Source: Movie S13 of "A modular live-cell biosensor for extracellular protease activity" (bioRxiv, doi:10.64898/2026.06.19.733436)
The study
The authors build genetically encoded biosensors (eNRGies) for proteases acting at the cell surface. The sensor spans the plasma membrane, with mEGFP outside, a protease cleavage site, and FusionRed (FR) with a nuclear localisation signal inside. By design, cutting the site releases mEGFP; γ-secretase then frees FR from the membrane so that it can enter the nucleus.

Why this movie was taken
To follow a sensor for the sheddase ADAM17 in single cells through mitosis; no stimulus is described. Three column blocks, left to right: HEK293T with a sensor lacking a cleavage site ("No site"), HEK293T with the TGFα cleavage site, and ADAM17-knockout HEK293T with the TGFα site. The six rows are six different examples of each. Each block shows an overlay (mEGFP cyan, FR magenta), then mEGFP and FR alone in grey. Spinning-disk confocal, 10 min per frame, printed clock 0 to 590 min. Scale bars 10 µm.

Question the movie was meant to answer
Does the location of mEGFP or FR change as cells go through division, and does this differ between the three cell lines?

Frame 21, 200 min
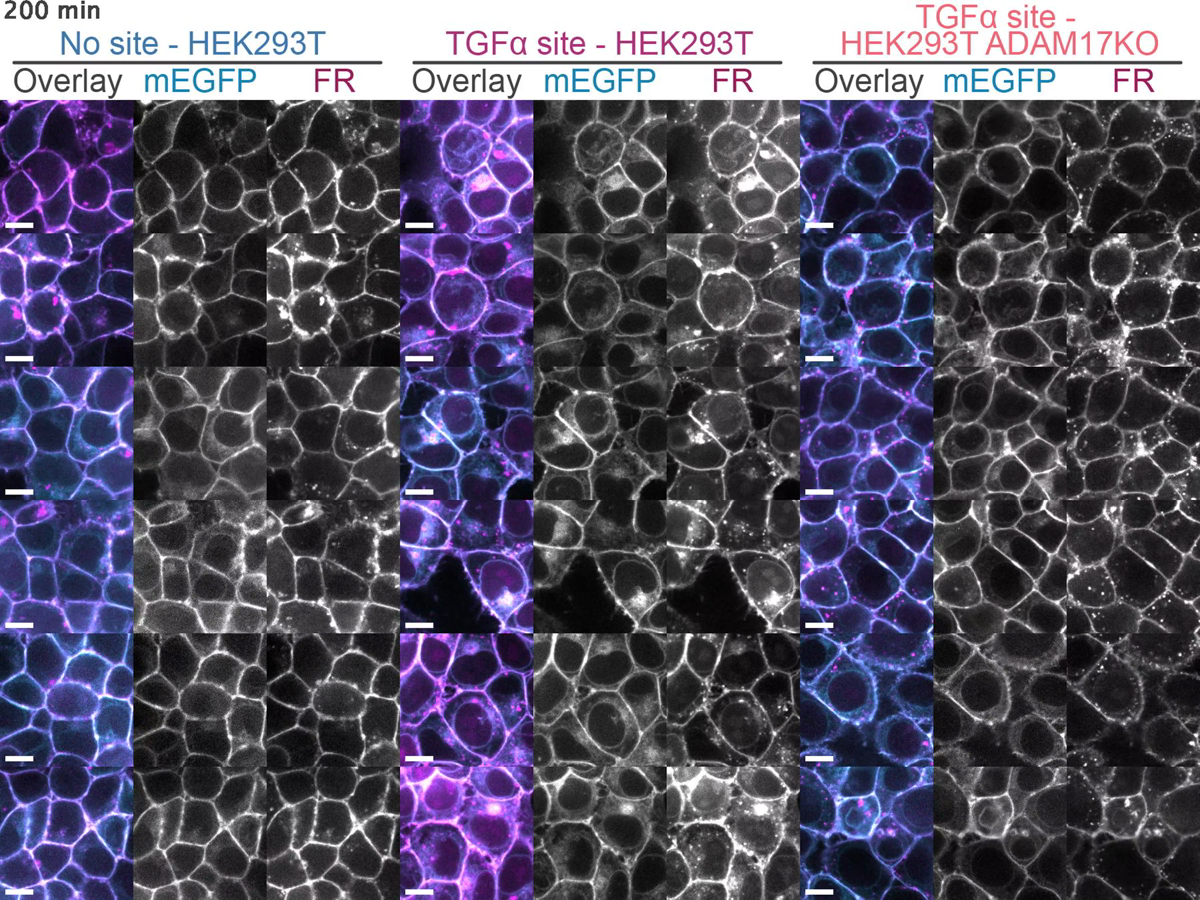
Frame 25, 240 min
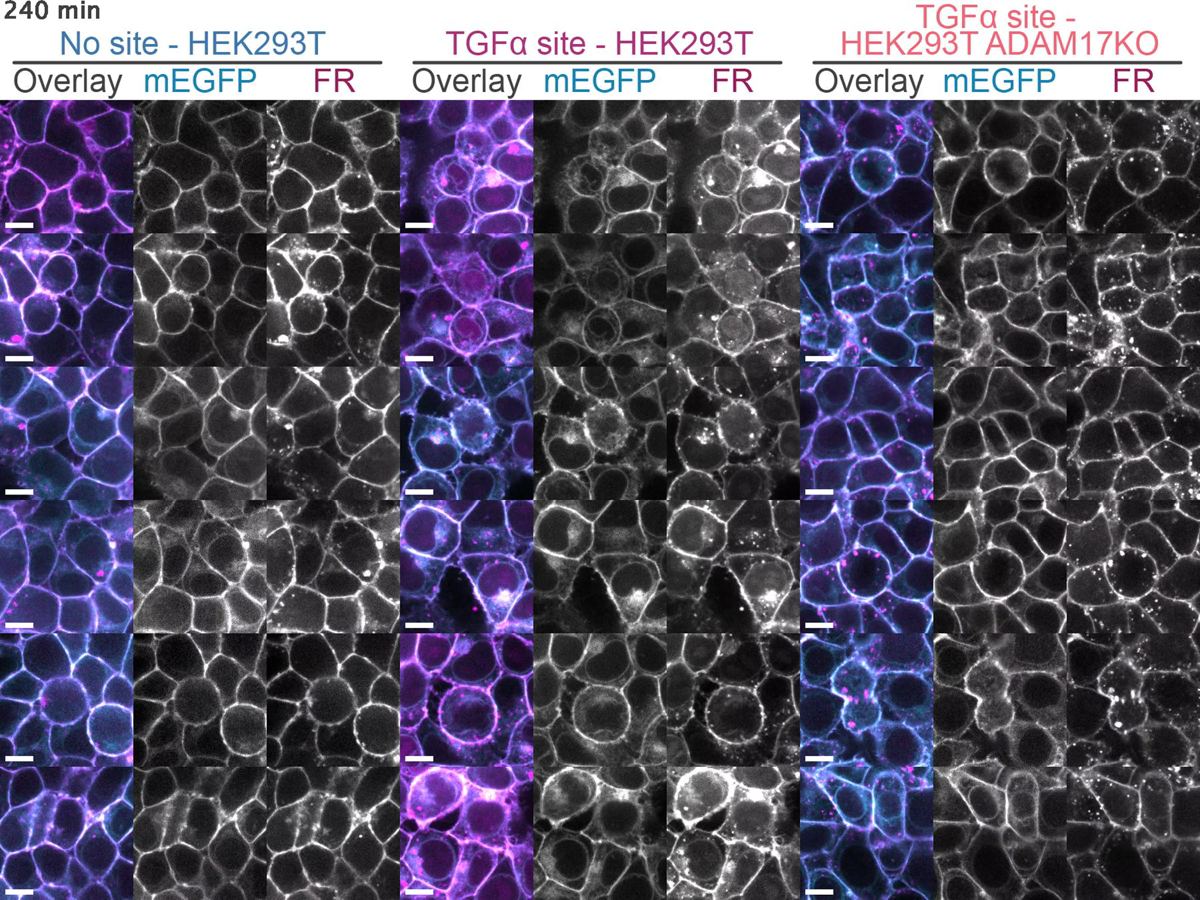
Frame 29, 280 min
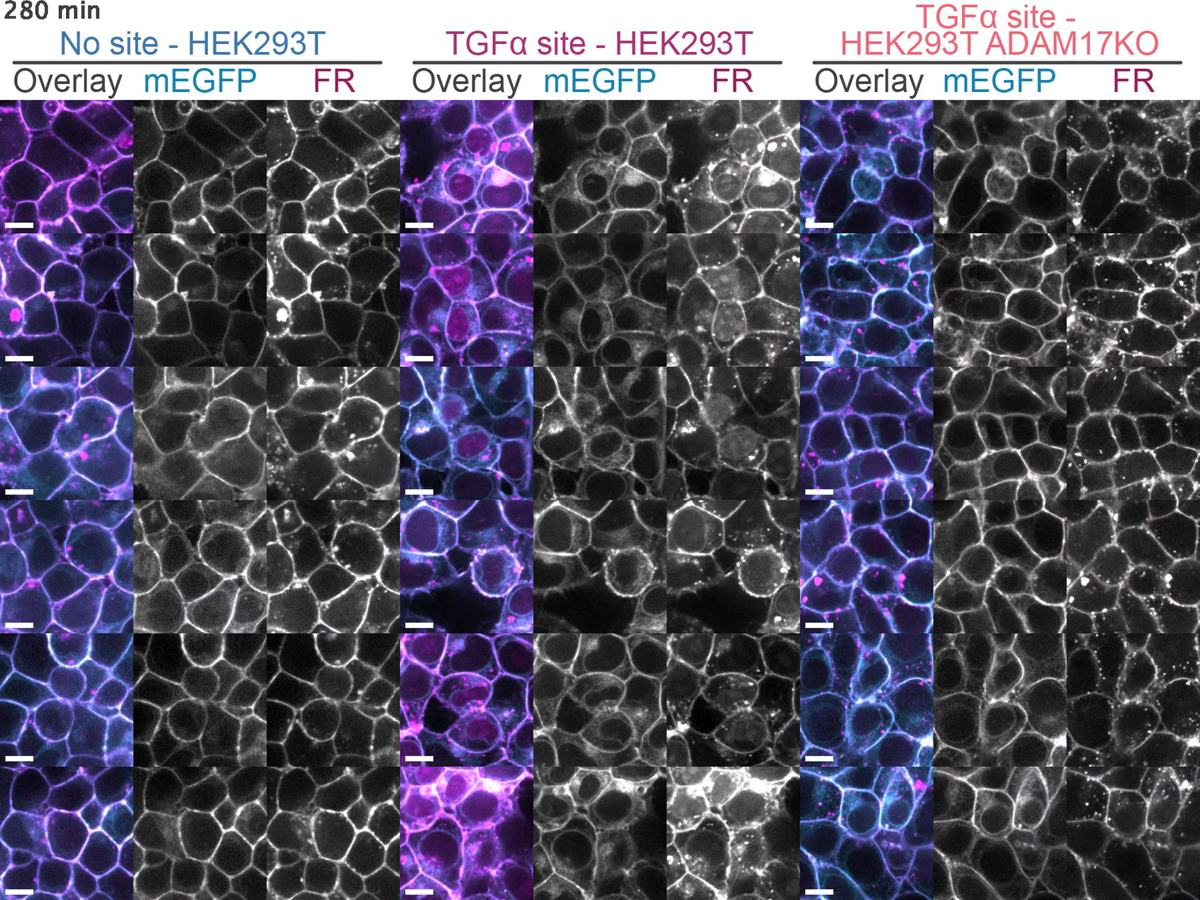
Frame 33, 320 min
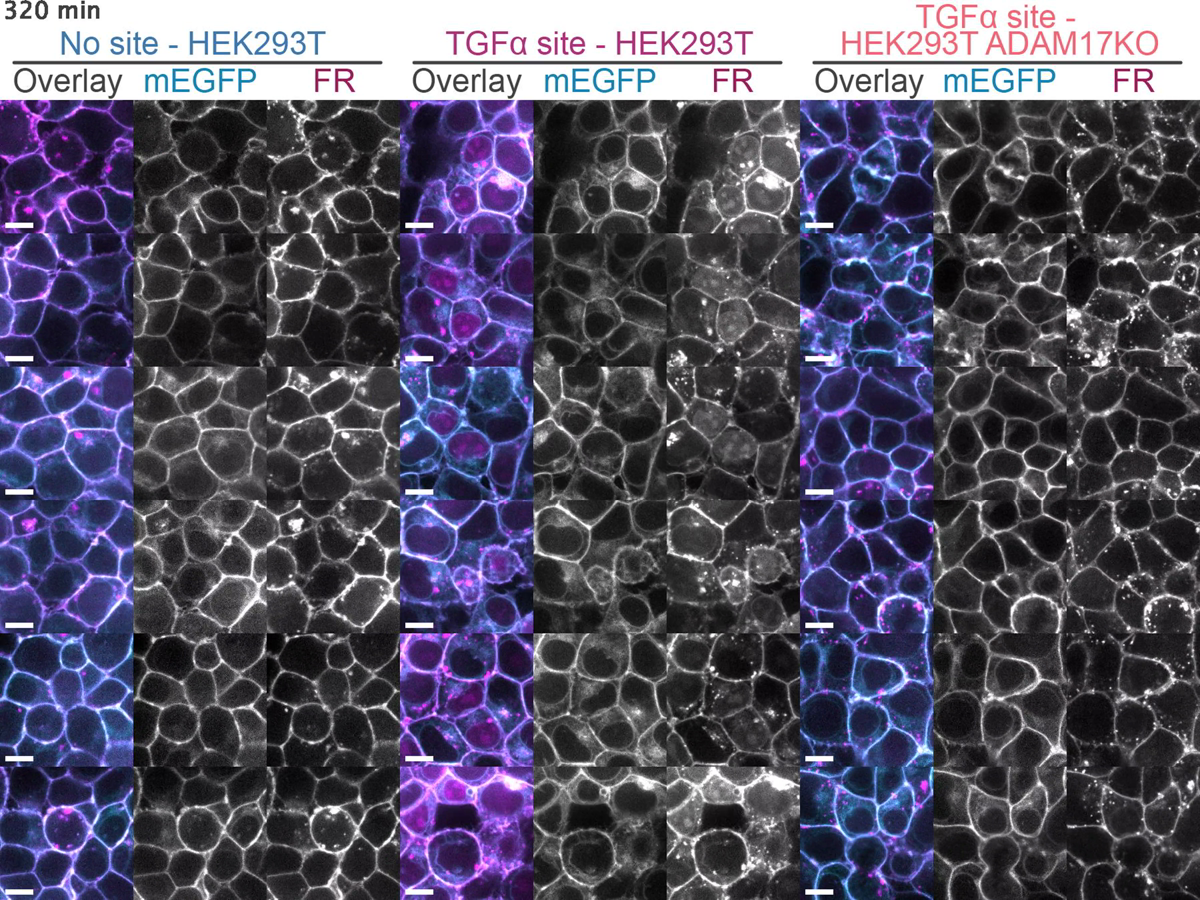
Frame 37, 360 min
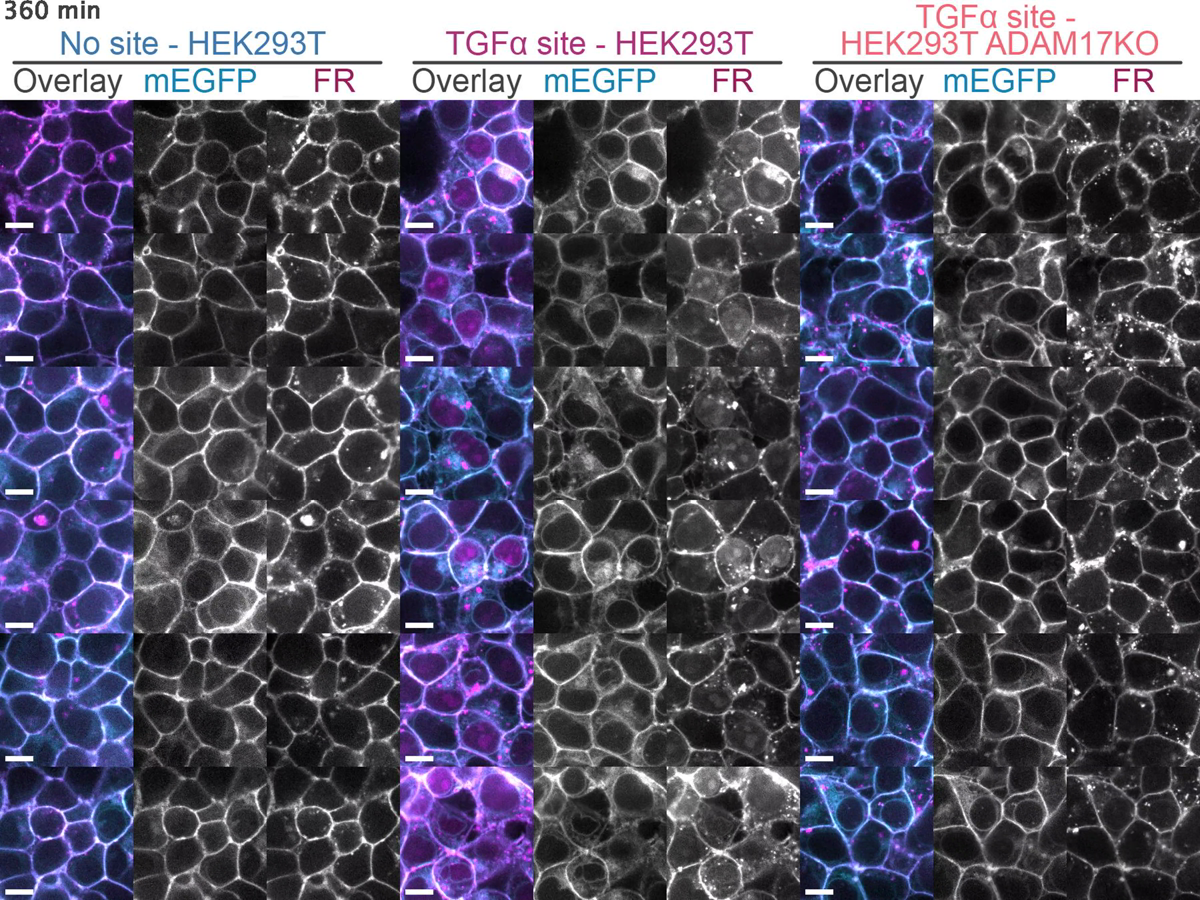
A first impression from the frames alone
Soluble FR may be made late in mitosis, around anaphase and cytokinesis, rather than at mitotic entry. Seen: in the fourth example the round cell at 280 min has a strong rim and moderate interior FR. At 300 min, as it becomes ruffled just before splitting, its whole interior is bright in FR. The sixth-example sphere at 410 min has a bright rim around a comparatively dark interior, and FR fills a daughter only by about 450 min. In the first example the bright rim is lost by 480 min and diffuse FR is present in smaller profiles by 490-500 min. Established: opening the nucleus should dilute an existing nuclear pool, not brighten the cell. Inference: ADAM17 and γ-secretase access to the sensor may rise in a window near mitotic exit, when cortex and membrane traffic change abruptly. Caution: mEGFP haze also rises at 300 min, so a tilted or grazing section and internal membrane could explain part of it.

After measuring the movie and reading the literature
When in division the sensor's red product appears
In all seven dividing wild-type cells measured, the freed red fragment ended higher than just after the nuclear envelope opened, by more than in any of six control cells, but it clearly began to rise while the cell was still round in only three of the seven, so the exact moment of release is not settled.

The tests that would settle timing could not be run on this movie: whole-cell volumes, a chromosome marker, faster frames, and inhibitors added during mitosis. What follows is a bounded answer from seven wild-type and six control divisions in one movie.

The sensor for ADAM17 frees a red fragment (FR) that enters the nucleus. The source paper already reports more nuclear FR after division, large only with ADAM17 and a cleavage site, and calls it a mitotic pulse; its plot omits the division itself. The first reader suggested that FR is made around anaphase and cytokinesis.

A rise inside the gap is seen. In the fourth wild-type example, raw FR in the mEGFP-poor part of the cell goes 58, 58, 67, 80, 90 from 270 to 310 min. The 280-290 min step occurs with mEGFP unchanged, in a round cell with a spindle-shaped gap, before the ruffled frame the reader chose. At 300 min the reader's caution holds: haze could supply 17-58% of the increase.

Across cells, FR rose from first round frame to first daughter frame more than in any control in 6 of 7 wild-type divisions (p=0.008). Dividing that rise in two is fragile. With the interior slope, the round stage exceeds controls in 3 of 7 and the division step in 6 of 7, which favours the first reader. With the rim slope, it is 5 of 7 and 3 of 7, which favours an earlier start. Three cells show the round-stage rise with both slopes; examples 2 and 4 are convincing, example 3 is weak. Raw FR falls while round in examples 1 and 5.

Part of the dark metaphase look fits dilution of the nuclear pool, but KO5 also dips by 7, and one wild-type cell does not dip. Part of later brightness is nuclear re-import, as in the sixth-example sphere, whose clear brightening comes only with a re-formed nucleus. A volume-weighted balance, from one daughter each, gains in 4 of 5 cells; example 1 shows none. One control, KO3, gains 12 after division, against 23-44 in wild type.

Conclusion: the late rise is real and follows the paper's pulse. Release confined to mitotic exit is disfavoured in examples 2 and 4, and is neither shown nor excluded in the others. Cleavage rate, γ-secretase access and any trigger are untested; dating cleavage from FR relies on delays measured with added TEV protease. No complete division was scored in the other movies. The nearest opened work is the source preprint; only a provisional order within mitosis is added.

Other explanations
1. A release window only at anaphase/cytokinesis (first reader): 22%. For: with the interior slope the last-round-to-daughter step exceeds controls in 6 of 7 cells, more than the round stage does (3 of 7). Against: it falls to 3 of 7 with the rim slope; examples 2 and 4 had already gained 18 and 11 while round.

2. Release at or before entry, later brightness only from re-import into nuclei: 8%. For: example 1 is conserved (48 to 49), and re-formed nuclei clearly concentrate FR, including the sixth-example case. Against: rise with no nucleus present in examples 2 and 4; 4 of 5 balances gain.

3. Optical or volume effect: 15%. For: mEGFP rises 39 to 51 at 300 min in example 4; interior slopes (mostly 0.2-0.8) are below rim slopes (about 0.8-1.5), so rim scaling makes early prometaphase look too dark (example 1: 7, 14, 22 against 36, 37, 40); KO3 rises by 12 as mEGFP rises; shrinking volume would concentrate FR only in cells that have soluble FR, so controls cannot fully exclude it. Against: example 2 rises as mEGFP falls from 30 to 25; most controls stay flat.

4. Steady cleavage with loss of FR blocked in mitosis: not separable from a pulse. From the paper's 149 min nuclear half-life, blocked loss would give about 5% per 10 min, below the 16-29% steps in examples 2 and 4, if cells began near steady state (assumed).

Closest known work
Nearest that I opened: the source preprint, 10.64898/2026.06.19.733436 (no PMC id). Same cells and same overall rise; it has no plotted values from 60 min before to 50 min after division. What is left as new is only a provisional ordering inside that gap from 7 cells.
PMC5656746 (opened by keyword search, a check: no match for mitosis, mitotic, cell cycle or CDK): iRhom2 phosphorylation controls stimulated ADAM17 shedding; same protease, no division timing in the words searched.
References 64 (Nelson 1999, TACE binds MAD2) and 65 (McClurg, ADAM17 activation by H. pylori) are cited by the preprint as linking ADAM17 and mitosis; only their reference entries were seen. Not opened; a search did not find the first.
PMC6315415 (EGFR endocytosis in mitosis, abstract only) and PMC5059621 (ADAM17 localisation, abstract only): related traffic, not shedding timing in mitosis.
Eight searches found no single-cell timing of ADAM17 shedding inside mitosis; they cover titles and abstracts of open papers only.

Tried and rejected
Rim-scaled subtraction, as the first reader suggested, was not kept as the main measure because it drove some cells negative (TG5 to -10, NS3 to -19); its counts are nevertheless reported, because they change the split between round stage and division. Rim mEGFP loss as an upstream readout: rejected, because it also fell at division in KO5 (223 to 84) and NS2 (201 to 82). First row-6 division (240-270 min): left out, stage unreadable. First ellipses for the later row-1 cell, and two for KO5, were misplaced and redrawn; the redrawn KO5 ellipses were not overlaid again. The first mass-balance run crashed and was repeated. No significance test was run with the rim slope. The earlier wording that controls show no comparable climb was withdrawn because KO3 gains 12 after division.

